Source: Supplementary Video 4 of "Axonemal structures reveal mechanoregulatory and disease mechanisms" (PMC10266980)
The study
The authors use cryo-EM to build atomic models of the axoneme, the microtubule and dynein machine inside motile cilia, from Chlamydomonas flagella and human respiratory cilia. They also study cilia from four people with primary ciliary dyskinesia (PCD), each homozygous for a variant in one axonemal gene.

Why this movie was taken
It records living ciliated respiratory epithelium, from nasal brushings, for non-PCD controls and the four patients. ODAD1 encodes a subunit of the outer dynein arm docking complex; CCDC39 and CCDC40 form a coiled coil on the doublet microtubules. High-speed video microscopy without fluorescence: grey levels are optical contrast, not a marker. Column A (labelled Royal Brompton Hospital): control above, ODAD1 splice-site mutation below (its inner label reads "misense"). Column B (labelled University of Leicester), top to bottom: control, ODAD1 stop (nonsense), CCDC40, CCDC39. Labels give 500 frames per second; printed frame counters differ between panels. Scale bar 5 µm in A; the small bars in B are hard to read.

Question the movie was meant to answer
How do the cilia move, if at all, in each sample, and how do the samples compare?

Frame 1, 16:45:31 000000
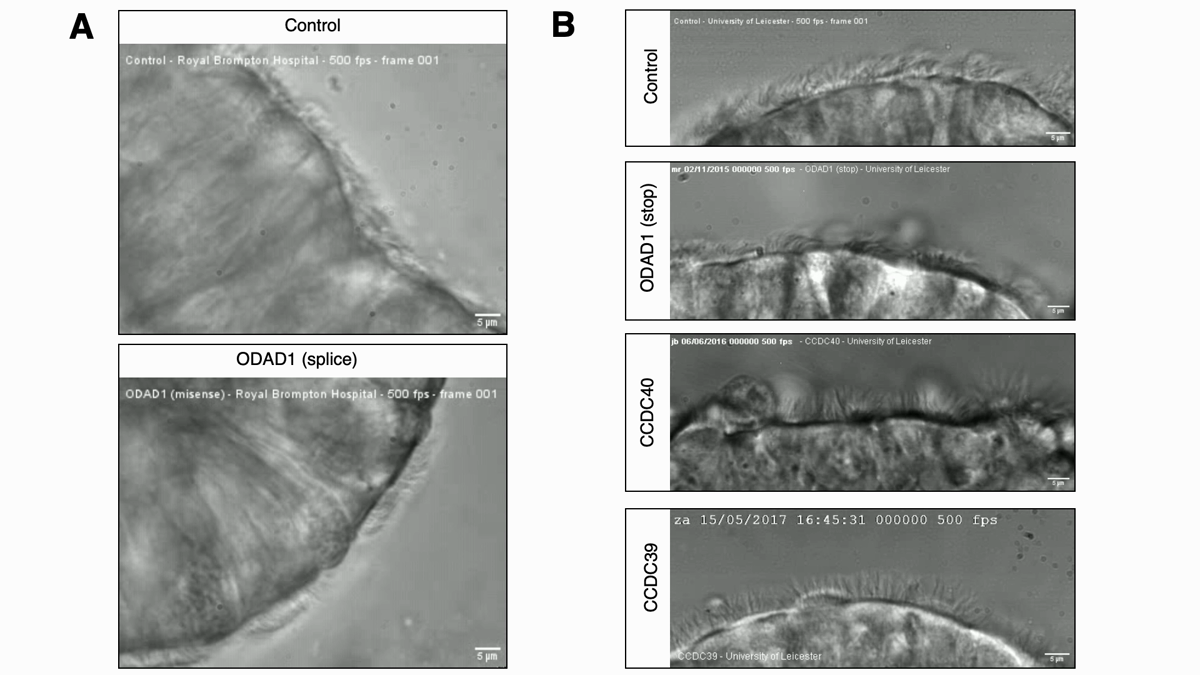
Multiciliated airway cells, seen edge-on in strips of nasal epithelium, carry a fringe of motile cilia on their apical surface that in the airway propels mucus. From other work, each cilium is built around an axoneme, nine doublet microtubules around a central pair. ATP-driven dyneins slide neighbouring doublets, and because the doublets are anchored and linked, sliding becomes bending. Outer dynein arms supply much of the power and beat frequency, and the docking complex containing ODAD1 fixes them to the doublets. The CCDC39–CCDC40 coiled coil acts as a 96-nm ruler that places the inner arms, radial spokes and nexin-dynein regulatory complex, which shape the bend. The movie therefore asks what motion survives losing the main motor's attachment versus the ruler.

All six samples have built cilia, so none of these variants abolishes ciliogenesis. Control cilia lean and curve at varied angles along the edge, as expected if they were caught at different beat phases. Many ODAD1 cilia lean or curve over the surface in a layer about 4–5 µm deep, while CCDC40 and CCDC39 cilia stand mostly straight and upright like bristles, reaching about 5–6 µm in CCDC39, perhaps because they bend little. A single frame cannot distinguish a resting posture from a moment in a stroke, so motility is still undetermined.

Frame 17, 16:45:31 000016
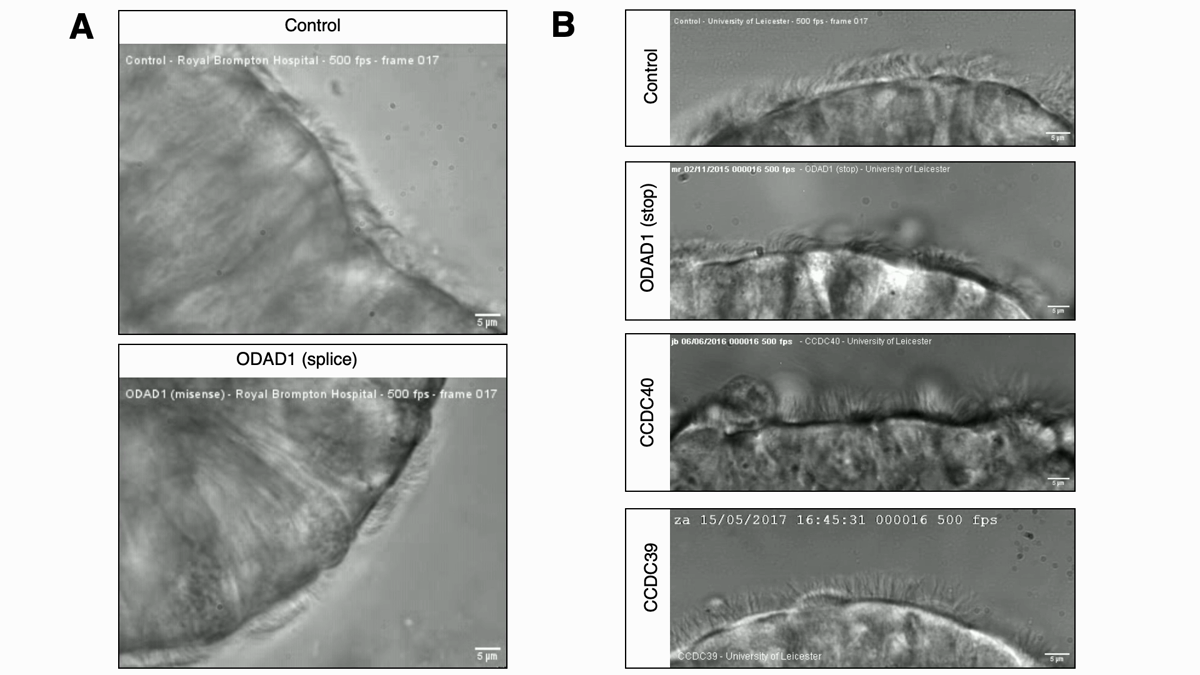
Only the control cilia make large changes of shape over these 16 frames, about 32 ms at the labelled 500 fps. In both controls the cilia change angle and curvature while the cell bodies beneath shift by about half a micrometre or less, so the axonemes are bending rather than merely riding on the tissue. In the Royal Brompton control, cilia lying close along the apical edge give way to ones projecting farther from it. Healthy airway cilia typically beat at about 10–15 Hz, so this is probably a third to half of a cycle, too little to separate power from recovery stroke.

Both ODAD1 samples keep their leaning cilia almost unchanged, which makes a resting posture more likely than a passing stroke phase. Probably, without docked outer arms, the remaining inner dyneins cannot drive a normal bend. CCDC40 and CCDC39 cilia remain upright, but some shafts tilt and regroup along their outer halves over cell bodies that do not move. That favours weak bending of the axonemes themselves, as stiff cilia with poorly placed inner arms might produce, although 32 ms is too short to show whether it repeats.

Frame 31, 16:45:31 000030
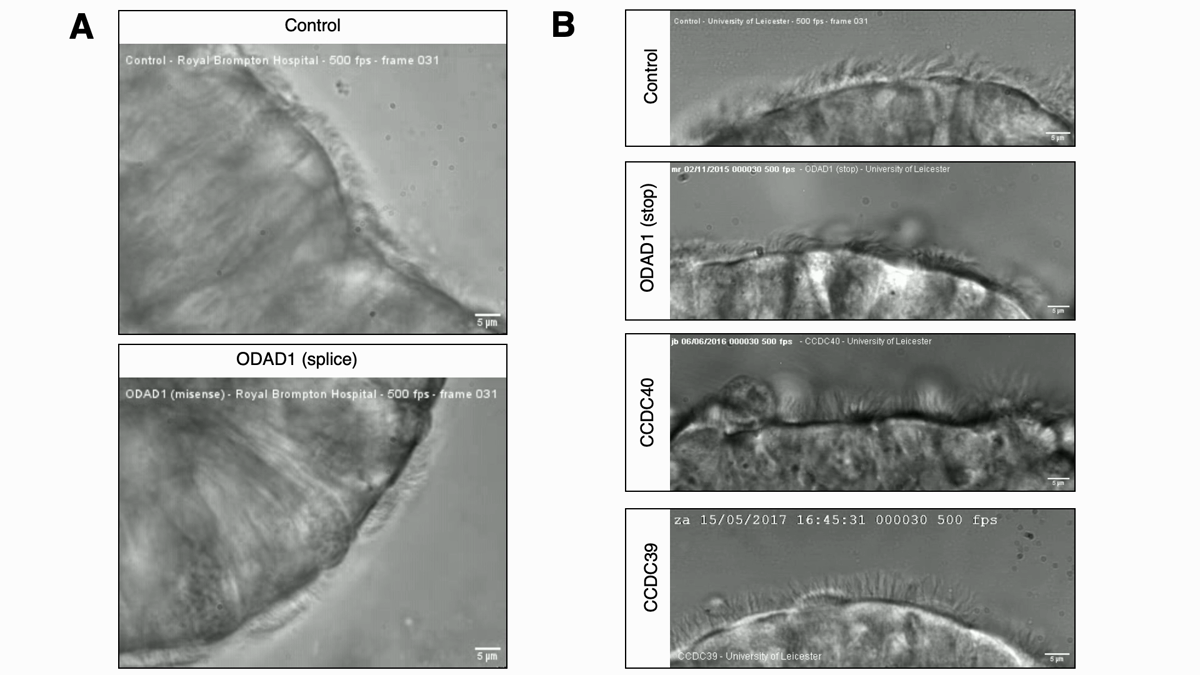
The control cilia keep bending, and in the Royal Brompton control the bend appears to reverse. Cilia on the slope that projected as distinct slanted shafts fold down progressively until they form a lower, compact fringe, while the cell edge beneath hardly shifts. They also lay low at the start, so about 60 ms may cover most of one beat, compatible with a normal airway rate. Reversal probably means dynein activity has switched between opposite sides of the axoneme, with elastic recoil helping. In the Leicester control, the cilia change lean into a more combed array, with differences along the edge that suggest staggered phases. Suspended particles show no clear net transport yet.

Both ODAD1 samples still hold the same leaning posture, strengthening the case for near-immobility, though slow beating remains possible. CCDC40 and CCDC39 cilia stay upright overall, but individual shafts in both keep shifting sideways near their tips above motionless cell bodies. In CCDC39 a small group near the crest tilts one way and begins to return. Neighbours move differently from one another, which a shared sway in the fluid would not easily produce, so weak, uncoordinated bending is the likelier reading.

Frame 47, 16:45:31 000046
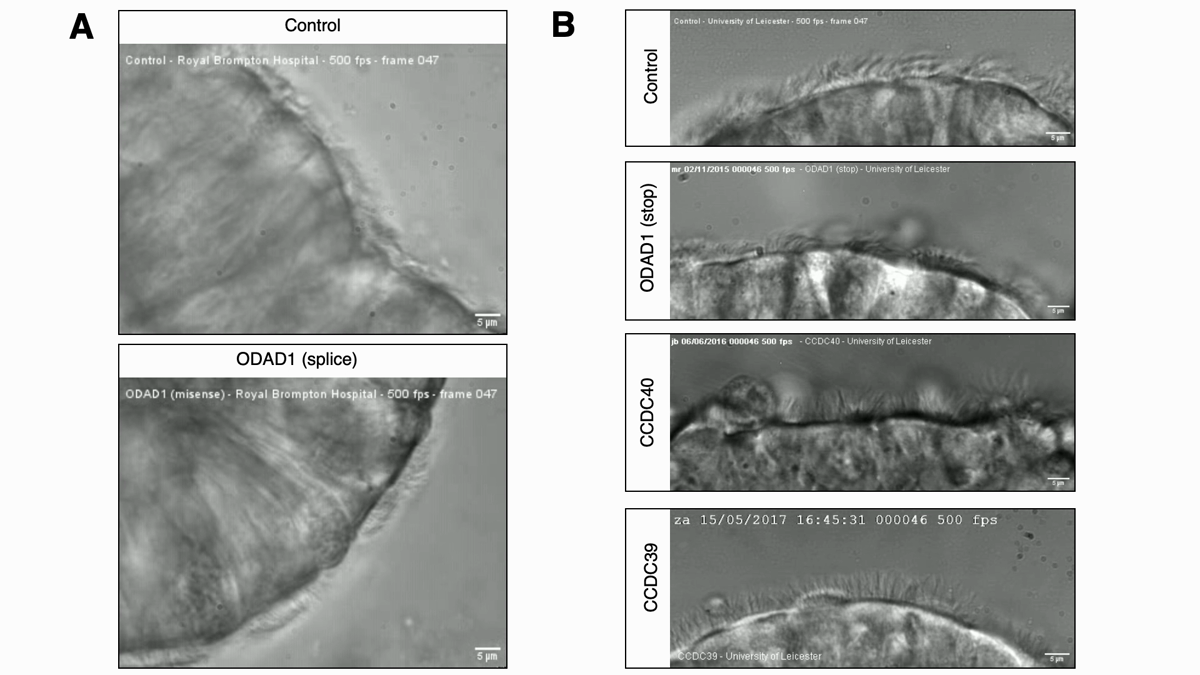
The control axonemes have moved on to the next part of their bending cycle. In the Royal Brompton control, the compact fringe on the slope loosens, and by the end cilia again project as a broader, more ragged layer. This probably begins a second beat: about 92 ms have now elapsed at the labelled 500 fps, compatible with a beat rate near 10–15 Hz. Fluid now moves with them. A clump of debris just beyond the cilia travels about 4 µm along the epithelium toward the concave dip within these 32 ms, and a small particle farther out goes the same way by about 2 µm. Other dots stay exactly fixed, so they are probably not suspended in the fluid. The Leicester control cilia swing from a combed array into longer, curved shafts leaning the same way along the crest, suggesting that neighbours are at similar phases.

Both ODAD1 samples keep the same posture for a time in which the controls go through roughly a beat, making normal-rate beating very unlikely. CCDC40 and CCDC39 cilia remain upright, with some shafts continuing to shift near their tips independently of their neighbours and of the cell bodies.

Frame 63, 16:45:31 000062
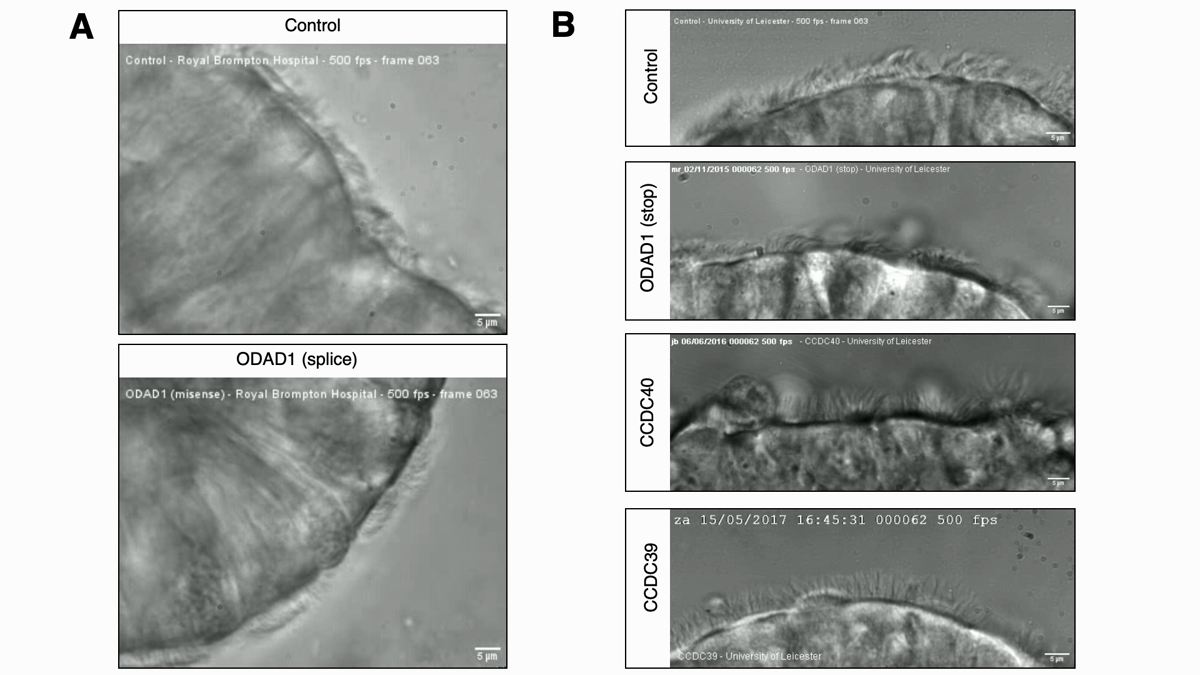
The control axonemes continue cycling, and neighbouring stretches of the Royal Brompton epithelium are now at different bend phases. Cilia on its upper slope first project as ragged, slanted shafts, then fold into a lower layer, while those nearer the concave dip gather into a thicker, curled fringe. The cells beneath rock by only about half a micrometre, so this is active bending; the rocking itself is probably the recoil of a free tissue strip against its own beating cilia. The offset suggests metachrony, in which each cilium's beat is timed by the fluid its neighbours move, though 32 ms is too short to follow a travelling wave. In the Leicester control, the combed, same-way lean on the crest gives way to more upright, curved and overlapping shafts, so the similar phases noted earlier were only transient.

Both ODAD1 samples still hold their leaning posture after about 124 ms, probably more than one control beat. CCDC39 and CCDC40 cilia remain upright, but in both some tips have swung by a micrometre or more and started back while adjacent shafts stayed put. That pattern points to feeble axonemal bending rather than passive sway, which should carry neighbours together.

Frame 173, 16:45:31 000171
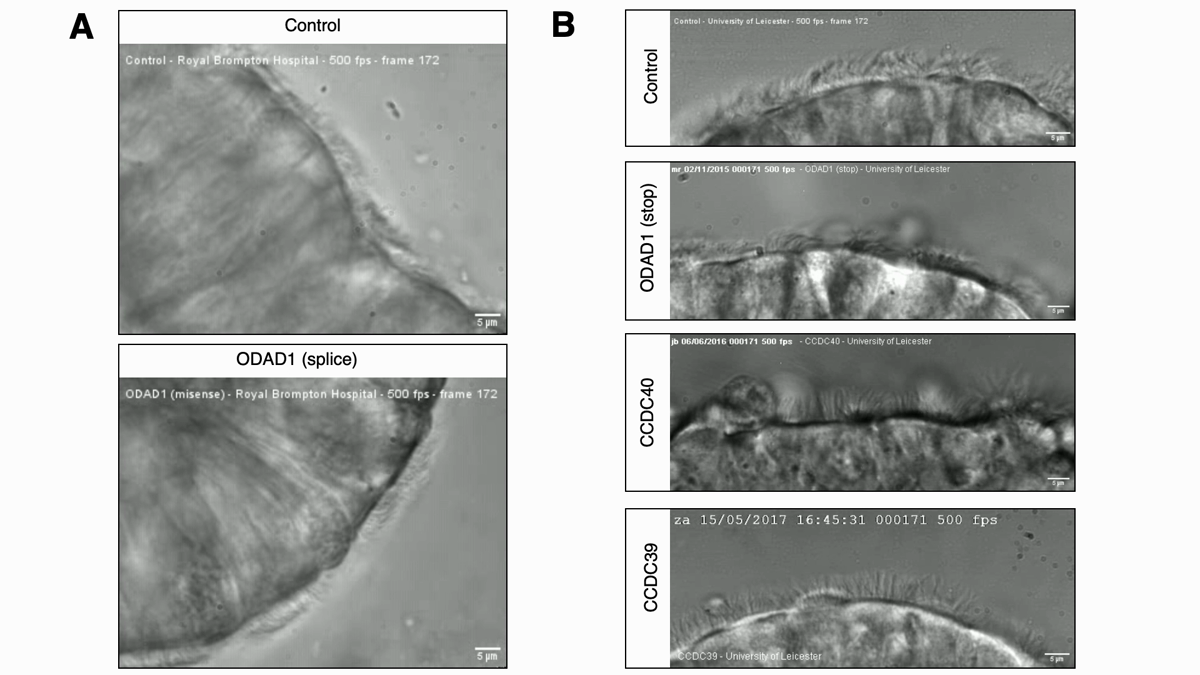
The Royal Brompton control keeps a steady beat and is pumping fluid. The thick, curled fringe in the concave dip repeatedly forms and sweeps down, returning roughly every 50 frames, so the axonemes complete a bend cycle in about 100 ms (near 10 Hz). A rod-like particle, a rounder body closer to the cilia and at least two small dots all drift the same way along the epithelium toward the dip. The rod and the rounder body each cover about 6–7 µm in the last 60 frames, and the dots keep a similar pace. Bodies of such different size and shape would hardly share a heading by swimming, so this is bulk flow, most simply driven by the cilia. The Leicester control also keeps bending, with no loss of its ciliary layer.

Both ODAD1 samples retain their leaning posture after about 340 ms, three or more control beats, so slow beating of appreciable amplitude is now unlikely too. CCDC39 and CCDC40 cilia are different: their shafts stand mostly upright over still cell bodies, yet scattered groups swing sideways and return. A CCDC39 group near the crest travels about 2–3 µm at the tips every 40–50 frames, while CCDC40 tips move less regularly. These axonemes are stiff and poorly coordinated but not motionless.

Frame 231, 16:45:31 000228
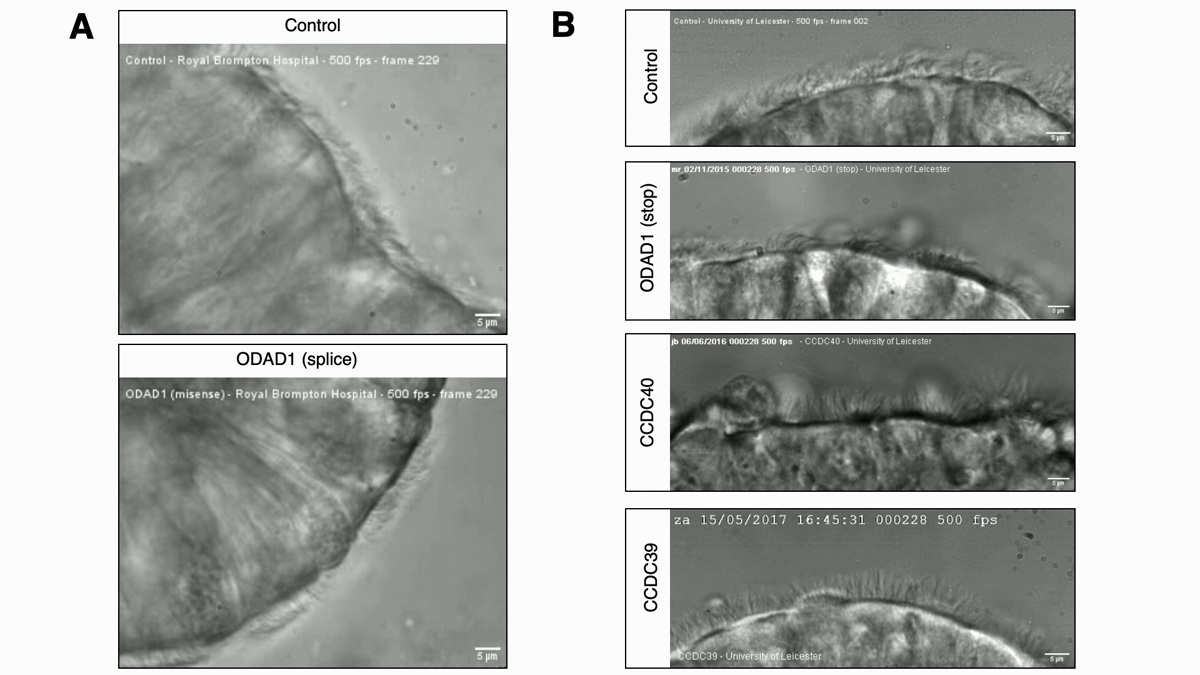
The Royal Brompton control completes roughly one more beat, about 114 ms, and the fluid transport is pulsed. The rod-like particle creeps toward the dip, nearly stalls for some 30–40 ms, then covers about 2 µm in the last 32 ms, as cilia on the upper slope change from projecting shafts to a swept-down fringe. A rounder body and a small dot nearer the cilia also surge, but about 20 ms before the rod, so one particle cannot say which bend is the power stroke. The shared net direction still means that the effective stroke sweeps toward the dip. Pulses shared by unlike particles favour beat-driven flow over steady drift or swimming. The rod also fades, probably leaving the focal plane.

The Leicester control keeps bending, but its clip has restarted from its first frames, so its latest posture does not continue the previous beat.

Neither ODAD1 sample shows a stroke after about 456 ms, four or more control cycles. CCDC39 and CCDC40 cilia still stand upright and lack a full, coordinated sweep, although tips in both continue to shift from side to side by a micrometre or more. Loss of the ruler therefore leaves some bending, but little of the amplitude needed to drive flow.

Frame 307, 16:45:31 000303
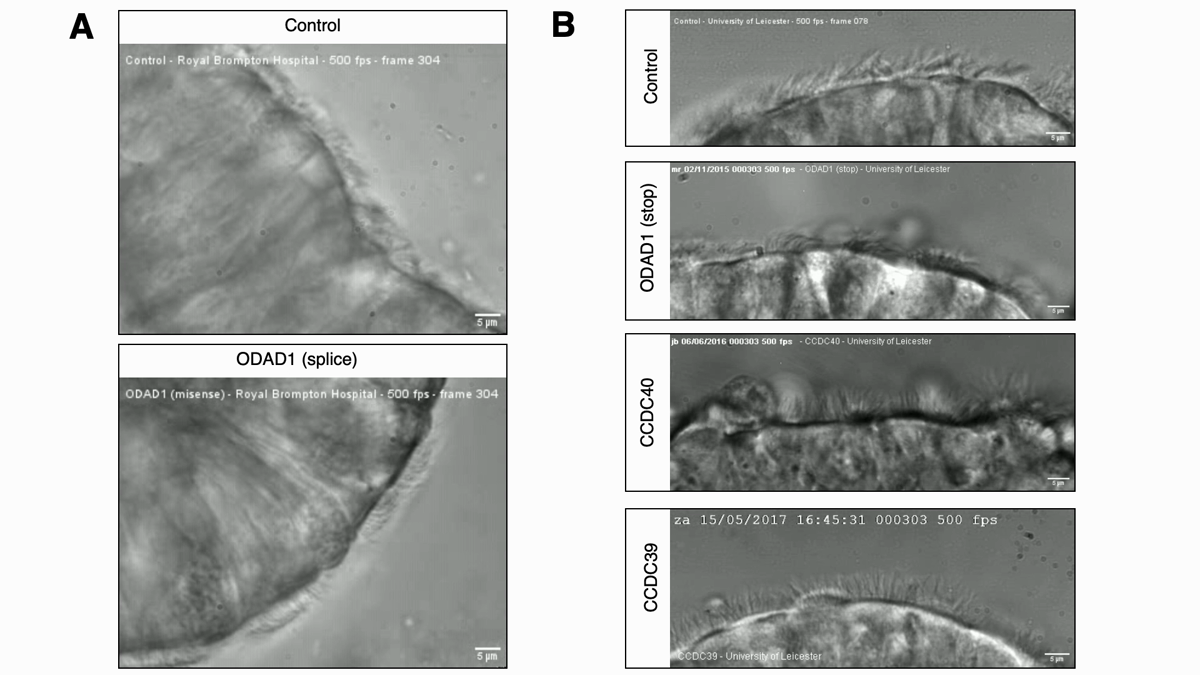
The Royal Brompton control keeps its rhythm, with no sign that its axonemes are tiring. Its cilia complete roughly one and a half more cycles in 150 ms: those in the concave dip make a thick, curled fringe, lose it, and re-form it about 47 frames later, close to the earlier 10 Hz estimate. The same rod-like particle reverses contrast as it passes through focus and travels about 7–8 µm, roughly 50 µm/s, although it is some 15–20 µm from the apical edge. Out-of-focus bodies just above the cilia of the dip instead move back and forth by a few micrometres in time with the beat and gain only 1–2 µm. Fluid there probably follows both strokes, while farther out the two average into a steadier one-way flow.

The Leicester footage is now replaying its opening frames and adds no new beats.

ODAD1 cilia still lean without a stroke after about 606 ms, some six control beats, so brief pauses between beats are an unlikely explanation. CCDC40 shafts, by contrast, fan apart, close up and tilt over an unmoving apical edge, and some tips swing by roughly 3–4 µm and back. CCDC39 shafts do the same on a smaller scale. Neighbours are not in step, so this is residual bending without coordinated propulsion.

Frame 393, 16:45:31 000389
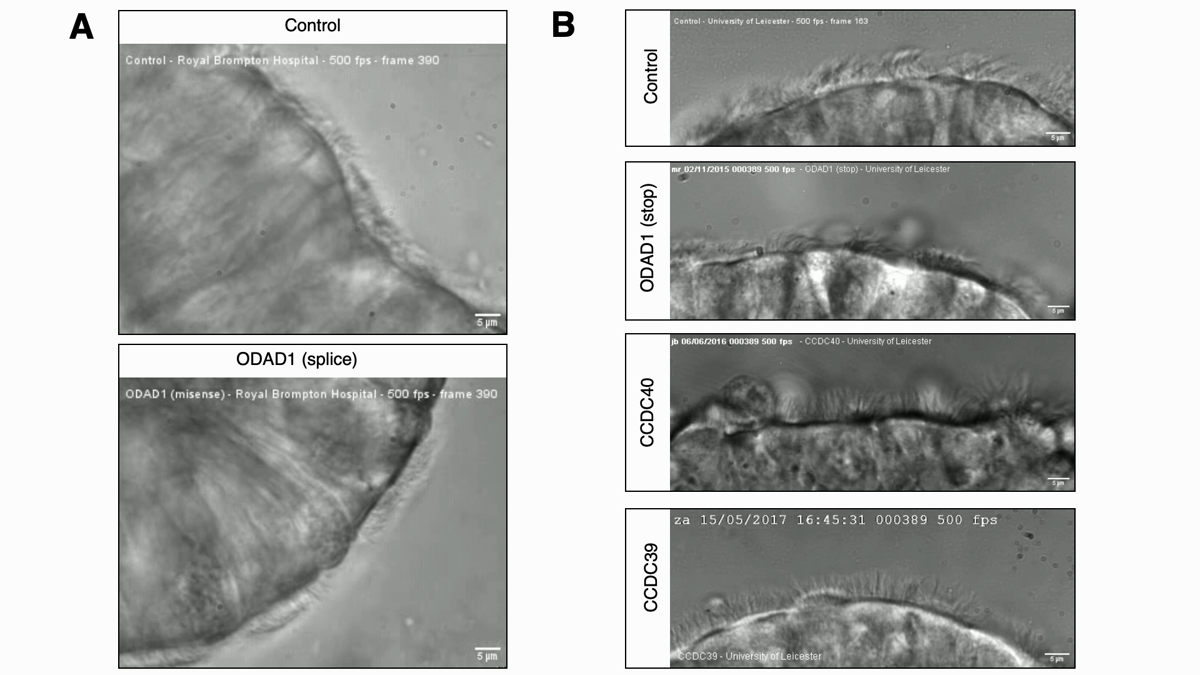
The Royal Brompton control cilia keep beating near 9–10 Hz, and fluid moves well beyond their reach. Splayed shafts stand up on the upper slope, fold into a low fringe, and project again roughly 54 frames (about 108 ms) later, so the dyneins sustain their rhythm. The rod-like particle far from the apical edge slows to about 20 µm/s, speeds up to about 70 µm/s and slows again. It nets 7–8 µm, toward the dip side but slightly away from the epithelium, while nearby fixed dots do not move. It speeds up and slows roughly once per ciliary beat, and other bodies have drifted in the same direction, so pulsed, cilia-driven flow explains it better than a swimming bacterium.

The Leicester footage remains a replay of frames already seen.

ODAD1 cilia hold their leaning posture through about 778 ms, seven or more control beats; if their inner dyneins remain active, they produce no visible stroke. CCDC39 cilia near the crest bend to one side and straighten about every 40–50 frames, at close to the control rate but over only 2–3 µm, while most of their neighbours hardly move. CCDC40 tips also continue to swing. Loss of the ruler thus spares some rhythm but not a full-amplitude, coordinated stroke.

